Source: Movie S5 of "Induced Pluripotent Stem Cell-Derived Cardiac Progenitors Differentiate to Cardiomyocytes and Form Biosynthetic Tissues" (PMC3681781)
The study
The authors reprogram mouse embryonic fibroblasts into iPS cells, differentiate them, and use puromycin resistance driven by an Nkx2-5 enhancer to select cardiac progenitors. They then test what these cells become in flat culture and in 3D engineered tissue.

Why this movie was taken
It is one of four movies (S3 to S6) with the same caption, showing live cells in a fibrin/Matrigel hydrogel inside a silicone (PDMS) mold. The mold has hexagonal posts, designed 800 µm long, 200 µm wide and about 1600 µm tall; the pale elongated bars are these posts, and the dark area between them is the cell-containing gel. The cells carry a red fluorescent reporter driven by the Myh6 promoter (cardiomyocytes), but this greyscale view looks like brightfield; the imaging mode is not stated for this movie. Single panel; no electrical stimulation is mentioned. Culture age, frame interval and scale bar are not given. The first frame looks blocky, probably from video compression.

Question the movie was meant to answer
Does the cell-containing gel move around the posts, and if so, where, in what direction and with what timing?

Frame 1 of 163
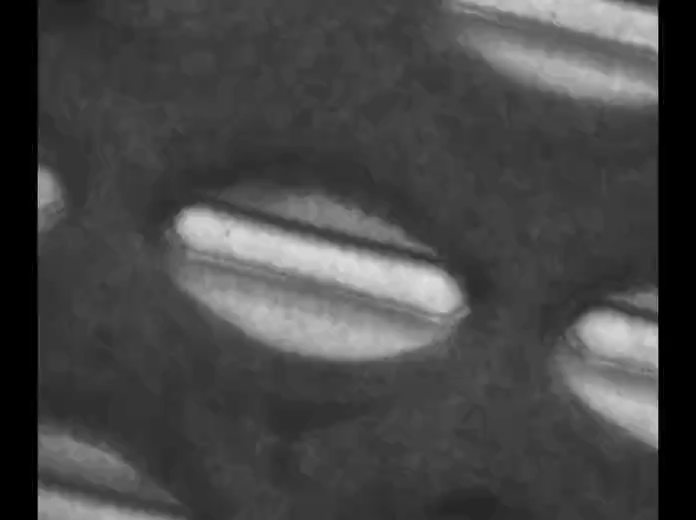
This is a small engineered heart tissue: cardiac progenitors derived from iPS cells, together with their progeny, embedded in fibrin and Matrigel and cast around silicone posts. In tissues like this, cells pull on the fibrin and compact it over days, while the posts resist and so set up tension that tends to align the cells. Any cardiomyocytes that form can beat spontaneously: an action potential admits calcium, the sarcoplasmic reticulum releases more, myosin pulls on actin, and calcium reuptake lets the cell relax. Gap junctions can spread the excitation so that neighbours shorten together.

Here the tissue appears already compacted. Dense, light-blocking gel forms a continuous network between posts, and at the central post it has drawn away from both long sides, leaving lens-shaped clear openings, while staying close to the two ends. That shape suggests the ends carry the load, with strands passing around each flank. The openings are unequal, so tension or gel thickness probably differs between sides.

Compaction requires only slow traction, which non-muscle cells also generate, so this frame cannot show beating. The test is whether the opening edges shift rapidly, rhythmically and together, then recoil. Compression has blurred the gel's texture, leaving those edges as the best strain markers.

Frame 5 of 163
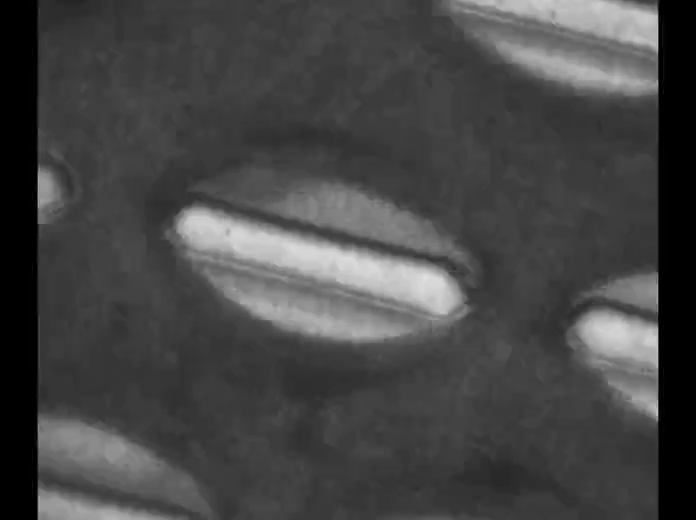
The tissue is moving as a connected sheet, sliding across its fixed posts with some local deformation. At the central post, the wider opening narrows while the one on the opposite flank widens, and the gel also shifts along the post. Openings at the neighbouring posts change in the same sense. The posts hold their places, which argues against stage drift. Scaled to the designed post length, the edge of the narrowing opening moves roughly 50 µm at mid-post, farther than the opposite edge.

A shared direction means force is transmitted through the fibrin network. Probably cardiomyocytes outside this view, or stronger on one side of it, are shortening and towing this region, which may be contracting too; recoil from an earlier contraction would look similar. Without a frame interval or a return stroke, beating is not yet established, and fluid-driven motion remains possible. The unequal openings I attributed to tension or thickness at least partly reflect the gel's momentary position.

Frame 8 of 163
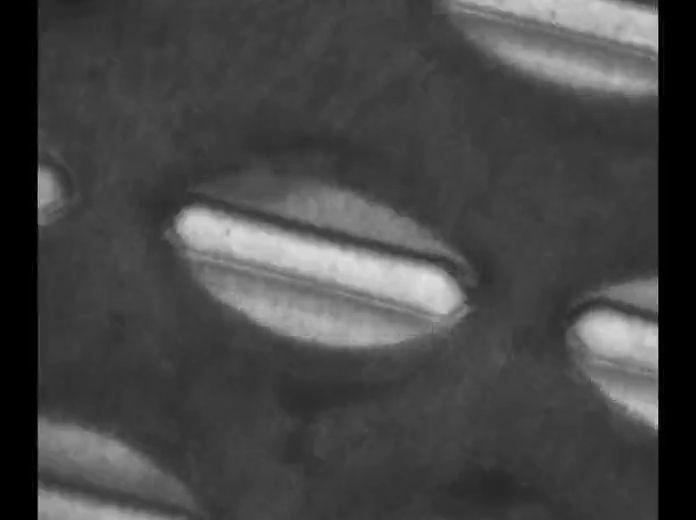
Most of the tissue reverses, but not all of it yet, so the gel is strained between regions at this turning point. Around the central post the opening with the more shaded interior narrows and the opposite one widens, its edge moving about 20 µm at mid-post by the designed post length, while the gel also slides along the post. The openings at the post lying beyond this one's end and at the post beyond the less shaded side shift the same way. The opening at the post beyond the shaded side barely changes. The posts stay put, so the gel is deforming around them rather than the stage moving.

This is probably the start of elastic recoil: as cardiomyocytes pump calcium back into the sarcoplasmic reticulum, cross-bridges detach and stretched fibrin pulls the sheet back. A second pull from elsewhere in the tissue could also explain it. The region that has not yet turned may relax later, or may be held by tension that has still to reach it through the gel. The movement appears in one frame after near-identical ones, so its speed cannot be judged, and a single reversal does not establish a rhythm.

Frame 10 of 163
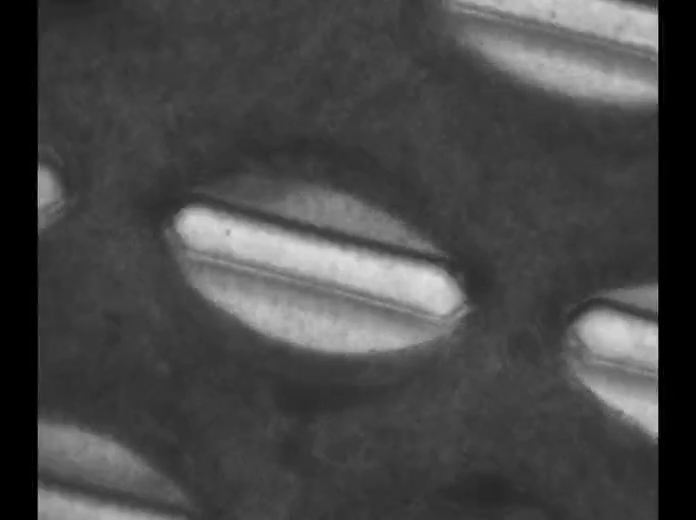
The tissue keeps moving in the direction of the previous step, and the region that had lagged now catches up, consistent with continued relaxation and elastic return after the first pull. Around the central post, the more shaded opening narrows and shortens as gel closes over one of its corners, while the opposite opening widens and extends toward the other end of the post. Using the designed post length as scale, the edges move roughly 10-20 µm across the post, and its corners shift farther along it. At the post beyond the shaded side, where the opening had barely changed, the edge now moves about 30 µm; at the post beyond the less shaded side it adds less than 10 µm. The sheet moves obliquely and is mechanically connected, but its parts do not turn at the same moment.

Falling calcium and cross-bridge detachment in cardiomyocytes would probably let stretched fibrin drive this return, although contraction elsewhere could pull the same way. The lag could come from later excitation of one region or from slow passing of strain through the gel. The shift again follows a nearly unchanged frame, so repeated video frames may explain the stalls. The reversal of direction argues against drift, but a second cycle is still needed to show rhythm.

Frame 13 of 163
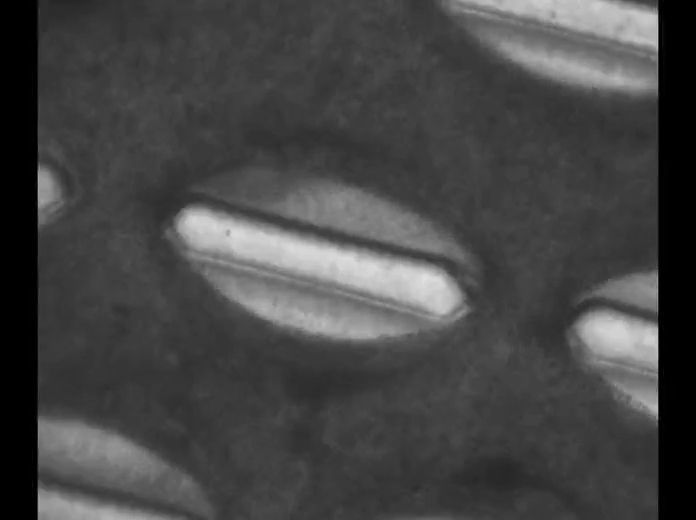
The tissue has reversed direction again, making the back-and-forth motion expected of a beating sheet. Around the central post, the more shaded opening widens and lengthens until a thin gap curls around one end of the post, while the opposite opening narrows and shortens. By the designed post length, the edges move roughly 20-35 µm across the post and the corners shift farther along it. Openings at the neighbouring posts follow while the posts stay fixed, so the gel still carries force as one unit.

This is the direction of the first pull, so probably a second contraction is starting: calcium rises in cardiomyocytes, cross-bridges re-form, and the sheet is towed obliquely. The opposite assignment, with this stroke as relaxation, remains possible, as does oscillating fluid.

Gel pulling clear of one post end suggests that contact and load change during each stroke, rather than staying at both ends as I first inferred. The shift comes after near-identical frames, so stroke speed cannot be judged.

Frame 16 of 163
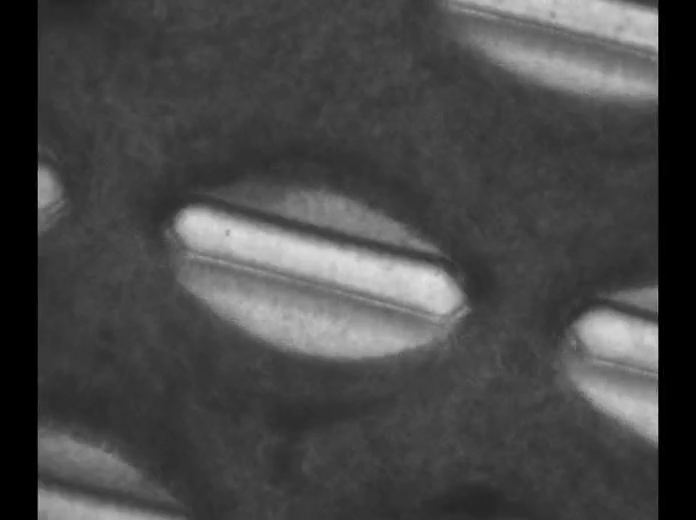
The tissue has swung back again, which completes a second out-and-back excursion and makes repeated beating the likeliest explanation. The gel slides obliquely toward the side of the less shaded opening, which widens at the central post and reaches past one end, while the shaded opening narrows and the gap that had curled around the other end closes. Openings at neighbouring posts follow while the posts stay put; the one beyond the shaded side moves least.

By the designed post length, the widening edge moves roughly 50 µm across the post, and the edge on the opposite side less. A dense patch farther out on the less shaded side travels about 90 µm, and so does the dark band of gel just outside the opening. The gel beyond the opening thus slides nearly as one piece, and the stretch is concentrated in the narrow margin facing the post, which the post may hold back or which may lie at another depth. The overall motion fits relaxation, with cardiomyocytes clearing calcium, cross-bridges detaching and strained fibrin recoiling, but contraction elsewhere could pull the same way.

The whole change appears in the last frame after near-identical ones, so stroke speed and beat regularity remain unresolved, and cyclic fluid motion is not excluded.

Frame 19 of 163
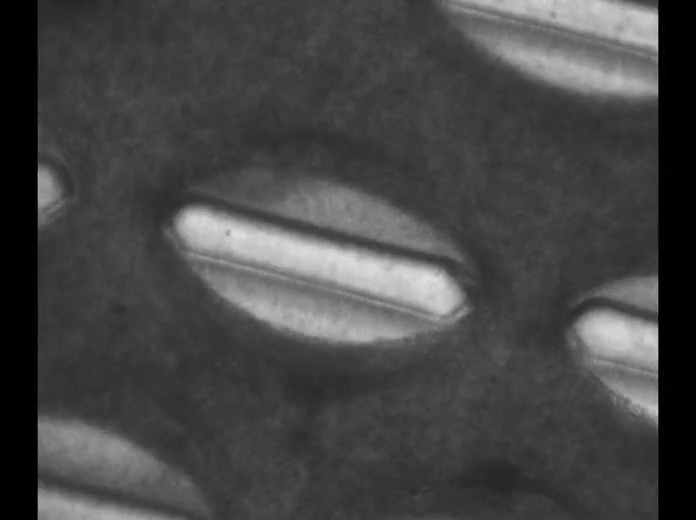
The tissue reverses again, starting a third stroke in the direction of the first pull, so the back-and-forth motion is now recurring, although its timing remains unknown. The gel slides obliquely: at the central post the shaded opening widens and extends around one end, while the opposite opening narrows by roughly 40-45 µm, scaled to the designed post length. Openings at neighbouring posts follow, and gel clears the visible end of one, so the motion extends across the field; the opening beyond the shaded side has narrowed only about 10 µm.

The dense patch beyond the less shaded opening travels about twice as far as that opening's edge, and the edge across the post moves least. The dark band just outside the opening goes as far as the patch, however, so the gel between them slides without clear shortening, and only the margin beside the post changes width. Cardiomyocytes are probably contracting as calcium activates their myofilaments, but this pattern does not show that the cells doing so are here: towing from elsewhere, with the post restraining nearby gel, looks the same. Recoil of stretched fibrin would too, so the contraction phase is only probable. The shift again appears in one frame after near-identical ones.

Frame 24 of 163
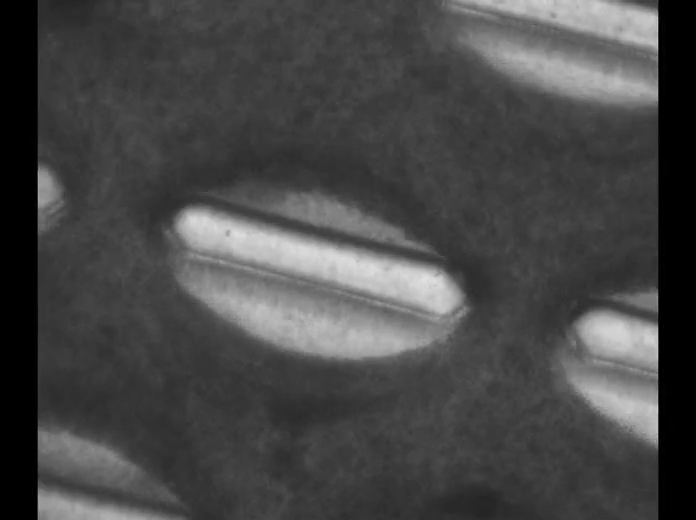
The tissue makes its third return in two steps. In the first, regions disagree: the opening at the post beyond the shaded side narrows by a further 10 µm or so, completing its outward stroke, while the gel beyond the less shaded opening has already begun to come back by about 10 µm. The central opening hardly changes between them. The sheet therefore turns at different moments in different places.

In the second step the whole field returns along the same oblique path. At the central post the less shaded opening widens by roughly 45 µm, scaled to the designed post length, and extends past one end, while gel closes the opposite opening and the gap around the other end. Neighbouring openings shift the same way around stationary posts. The dense patch travels about 80 µm, and so does the gel just outside the opening, so most of the gel slides together and only the margin beside the post stretches.

This is probably relaxation: cardiomyocytes lower calcium, cross-bridges detach, and strained fibrin and passive cell elasticity restore length. Contraction elsewhere could pull this region back too, so the phase stays unproven. Later excitation or slower strain transfer could explain the region that turns last. Each step follows near-identical frames, and intermediate motion, even whole cycles, may be missing.

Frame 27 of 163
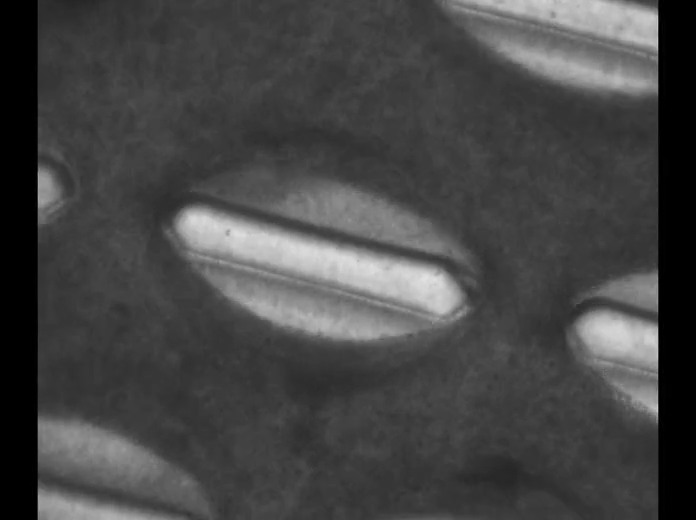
The tissue begins a fourth stroke in the direction of the first pull, so the gel is again retracing its path, as beating with elastic return would produce. Around the central post the shaded opening widens and reaches past one end, while the opposite edge closes in by roughly 50 µm, using the designed post length as scale. Openings at neighbouring posts follow, and a gap appears around the visible end of one, while the posts stay fixed.

The dense patch farther out travels about 100 µm, and the gel between it and the opening travels nearly as far, so this gel slides rather than clearly shortening; the difference from the opening's edge arises in the margin beside the post. Calcium-activated cardiomyocytes are probably contracting, here or farther off, and recoil after contraction elsewhere remains possible. The patch now resembles a curved rim with paler material beyond it, so it may be thickened gel bordering another opening, with its travel reporting that margin's motion.

The jump again follows near-identical frames, so neither stroke speed nor beat rate can be read.

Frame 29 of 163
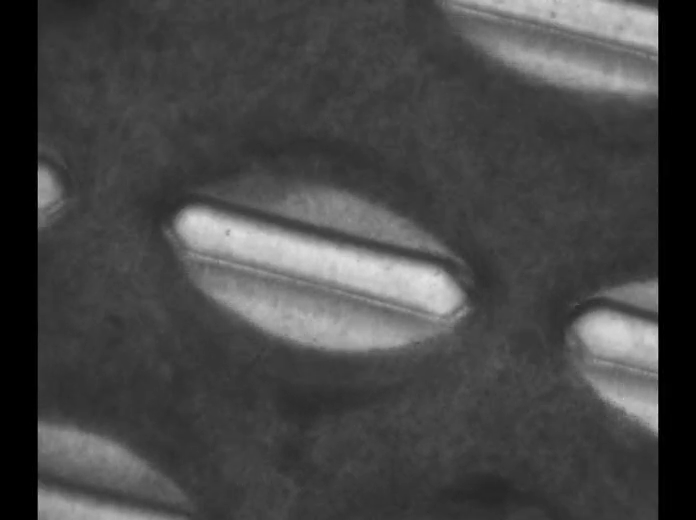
The tissue has begun its fourth return, and it is probably caught partway, with some regions farther along than others. At the central post, the less shaded opening widens by about 30 µm, scaled to the designed post length, against about 50 µm in earlier full returns, while the shaded opening narrows and gel closes in around one end. The gap around the end of one neighbouring post shrinks too. The opening beyond the less shaded side shifts by about 20 µm, but the one beyond the shaded side by less than 10 µm.

The dense rim and the gel just outside the central opening both move nearly twice as far as the opening's edge, so the bulk of the gel slides together and the margin by the post follows less. The region beyond the shaded side again seems to respond last. That fits cardiomyocytes releasing tension in sequence, or at once with the strain reaching that region late through fibrin; contraction elsewhere could pull similarly, and a smaller stroke could mimic a midpoint. The preceding frame is nearly identical to the last position, so relaxation speed remains unreadable.

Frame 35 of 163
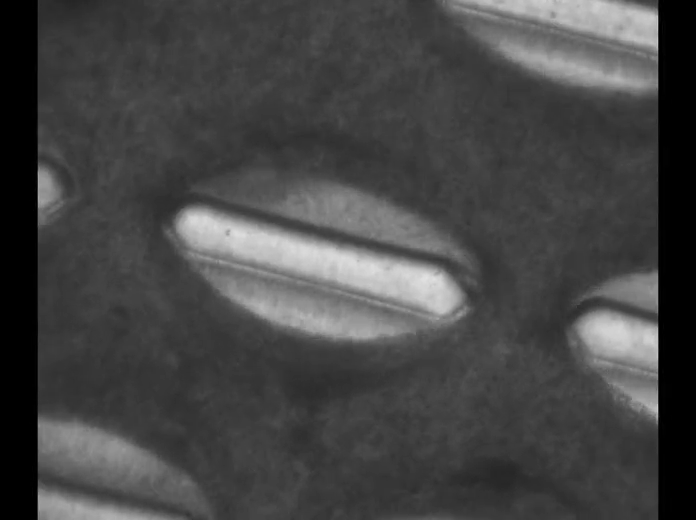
The tissue goes from its fourth return into a fifth stroke in the direction of the first pull, and the two overlap across the field. In a first step, the opening beyond the shaded side goes on widening, by 15-20 µm, while the opening beyond the less shaded side and the dense rim have already turned outward, by about 10 and 20 µm. The central opening, lying between, changes by only a few micrometres. One part of the sheet is therefore still moving in the return direction when another has begun the next stroke.

In the second step all regions move outward. The less shaded opening at the central post narrows by nearly 30 µm, scaled to the designed post length, the shaded one widens, gel clears one end of the post, and the lagging opening reverses by 25-30 µm.

The first step is therefore not simply early shortening. Probably the return peaked between recorded frames, so the fourth return may have been larger than it looked, and one region turned after the others. Cardiomyocytes there may be excited later, with calcium and cross-bridge cycling delayed, or strain may take time to pass through the gel. Near-identical frames surround both steps, so the apparent hold need not be a real pause.

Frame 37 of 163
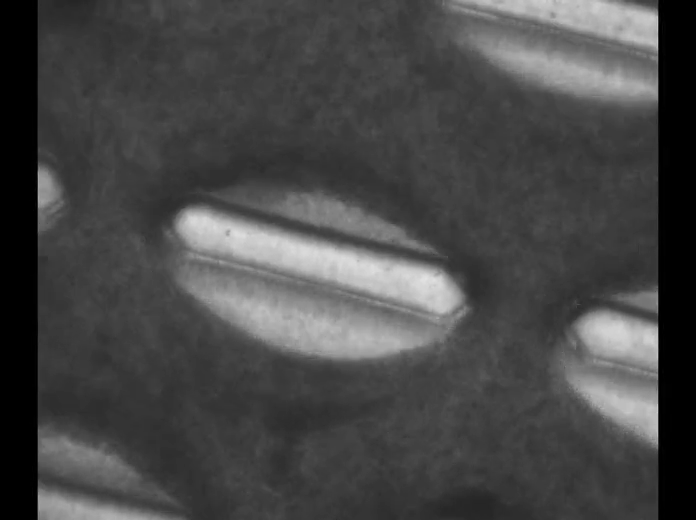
The tissue makes its fifth return, at full size, so the smaller recorded fourth return was not the start of a lasting decline in excursion. Gel slides obliquely back along the same path: at the central post the less shaded opening widens by roughly 50 µm, scaled to the designed post length, and reaches around one end. The shaded opening narrows, and gel closes over its far corner. Openings at neighbouring posts shift the same way around stationary posts.

The dense rim travels about 100 µm, and the gel between it and the central opening nearly the same, so the sheet there slides with little change of length while the margin beside the post moves less. That is probably relaxation, as cardiomyocytes lower cytosolic calcium, cross-bridges detach and strained fibrin recoils; contraction elsewhere could still draw this region back.

The gel crosses its whole range within one frame interval, after a frame without visible change. This supports undersampling: a full excursion can fit between frames, so the fourth return may simply have been sampled away from its peak.

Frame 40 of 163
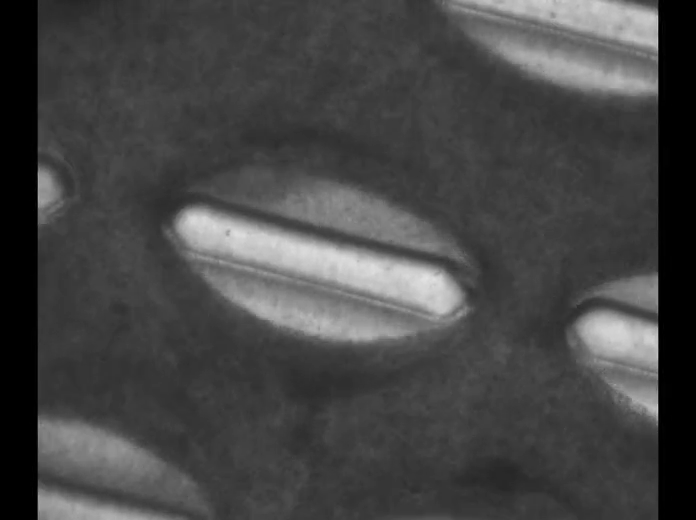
The tissue makes its sixth stroke in the direction of the first pull, again at full size. At the central post, the less shaded opening narrows by roughly 50 µm, scaled to the designed post length, while the shaded opening widens and a thin gap curls around one end. Gel also draws away from the ends of neighbouring posts, which stay fixed. Cardiomyocytes are probably shortening as calcium activates their myofilaments, though elastic recoil could move the sheet the same way.

The dense rim beyond the less shaded opening travels about 100 µm, and dark bands of gel just outside both flanks of the post also move much farther than the edges beside them. A restraint by the post would give this on both sides at once: gel away from the post slides freely while the margin against it lags. Tilting gel, with different depths moving by different amounts, is the alternative. Neither tells us whether the contracting cells lie here or elsewhere. The stroke appears in one frame after near-identical ones, so its speed stays unreadable.

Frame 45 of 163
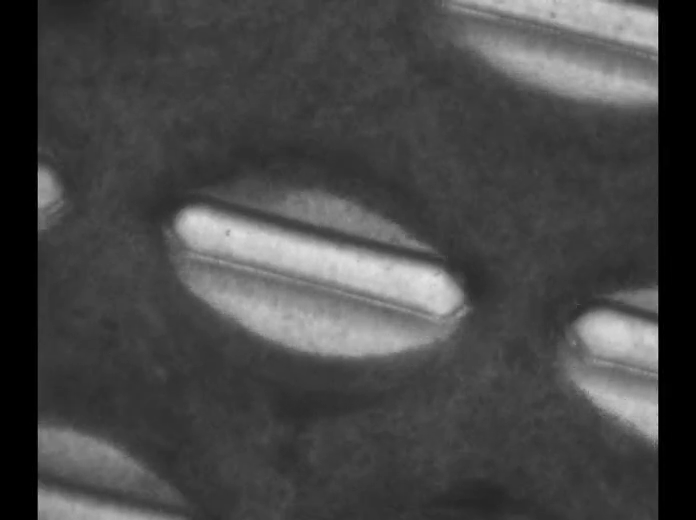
The tissue makes its sixth return in two steps, and regions again differ in timing. In the first, the less shaded opening at the central post widens by only about 10 µm, by the designed post length, and the dense rim starts back by 20 µm or so. Meanwhile the opening at the post beyond the shaded side narrows slightly more, as if still finishing its outward stroke.

In the second step the whole sheet returns obliquely. The central opening widens by a further 35 µm or so, the shaded opening shrinks by less, and the thin gap around one post end closes. The opening beyond the shaded side now reaches its fullest width, whereas the one beyond the less shaded side remains well short. The incomplete return therefore belongs to part of the sheet, not all of it, which suggests different phases of one beat more than a uniformly weak excursion.

Cardiomyocytes are probably lowering cytosolic calcium, letting cross-bridges detach and strained fibrin recoil, although contraction elsewhere could pull likewise. Those parts that fall short may not have arrived yet or may already be leaving. Near-identical frames separate the steps, so the hold cannot be read as a sustained contraction.

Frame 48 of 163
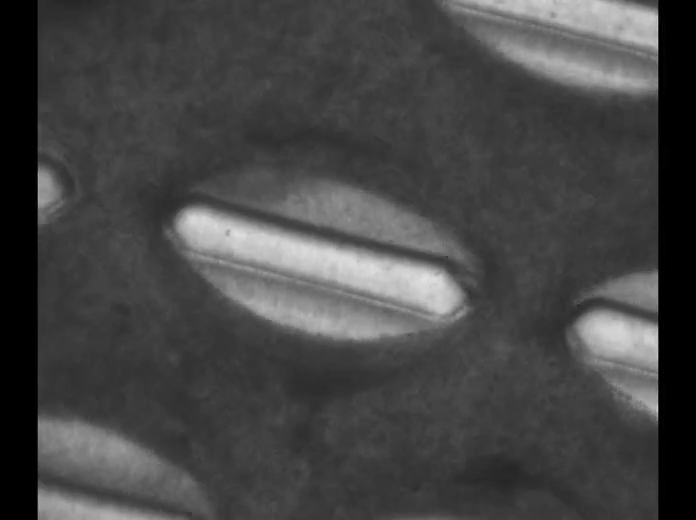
The tissue makes its seventh stroke in the direction of the first pull. Gel slides obliquely across the central post: the less shaded opening narrows by roughly 50 µm, scaled to the designed post length, while the shaded opening widens by about 35 µm and spreads around one end. Openings at neighbouring posts follow while the posts stay fixed, so force still passes through the connected gel. The opening beyond the shaded side retreats from its full width, while the one beyond the less shaded side, which had not fully returned, has less far to go.

The dense rim farther out moves about 80 µm, roughly retracing its shortened return. If this stroke is contraction, cardiomyocytes are probably shortening again as calcium re-engages cross-bridges. The short return of part of the sheet need not mean that they fired before fibrin had recoiled, because sparse sampling could have missed the peak there. Paler material visible beyond the rim supports its being the margin of another opening. Near-identical frames precede the jump, leaving stroke speed and beat rate unresolved.

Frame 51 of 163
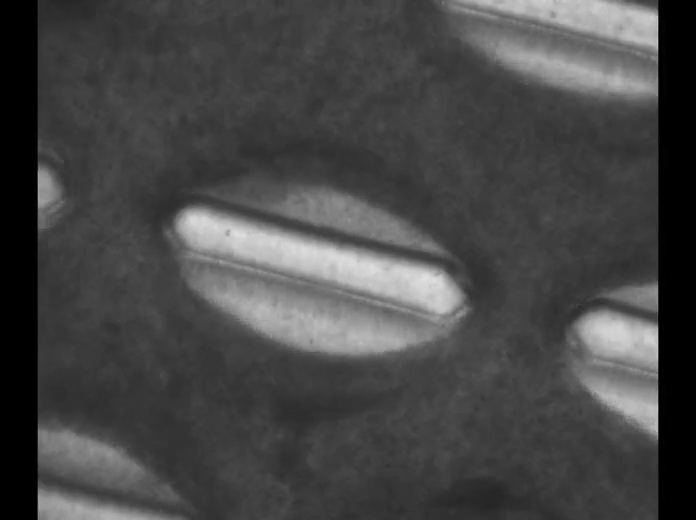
The tissue makes its seventh return, so gel that had been pulled obliquely one way is again released or drawn back along the same path. At the central post, the less shaded opening widens by roughly 45 µm, scaled to the designed post length, and extends past one end, while the shaded opening shrinks and gel closes the gap around the other end. Openings at neighbouring posts follow while the posts stay fixed, but the one beyond the shaded side has widened by only about 15 µm, well short of its full range.

Dark bands of gel on both flanks of the central post travel farther than the opening edges beside them, and the dense rim moves roughly 75 µm. The gel margin thus appears to spread on the leading side and compress on the trailing side, as expected if the post holds back nearby gel, or if the gel tilts. Cardiomyocytes are probably relaxing as calcium is cleared, but contraction elsewhere could produce the same pattern. The region beyond the shaded side again responds late, through delayed activation or slow strain transfer. The jump follows near-identical frames, so its speed remains unknown.

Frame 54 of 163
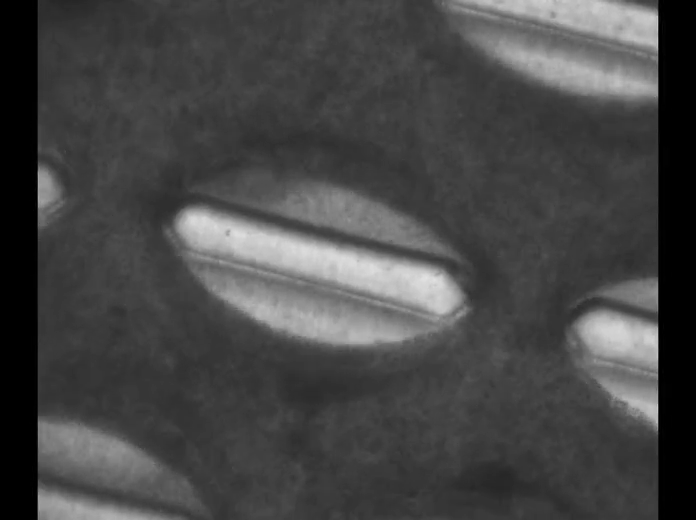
The tissue is turning from return to its eighth outward stroke, and its regions move in opposite directions. At the central post the less shaded opening narrows by roughly 25 µm, scaled to the designed post length, while the shaded opening widens by about half as much. The opening beyond the less shaded side also moves outward by 25 µm or so, and the dense rim has gone about two-thirds of the way to its outward position. The opening beyond the shaded side instead widens by another 5 µm, so that region is still on, or only just past, its return.

The sheet is thus mechanically connected but not moving as one rigid piece: there is a visible lag across the field. If outward motion is contraction, calcium has probably bound troponin and cross-bridges are pulling in most of the field while the lagging region still relaxes. Delayed excitation through gap junctions could cause this, and so could slow mechanical transfer or uneven load; recoil from contraction elsewhere would also fit. Near-identical frames precede the step, so the seventh return may have peaked unrecorded and the lag cannot be put in seconds.

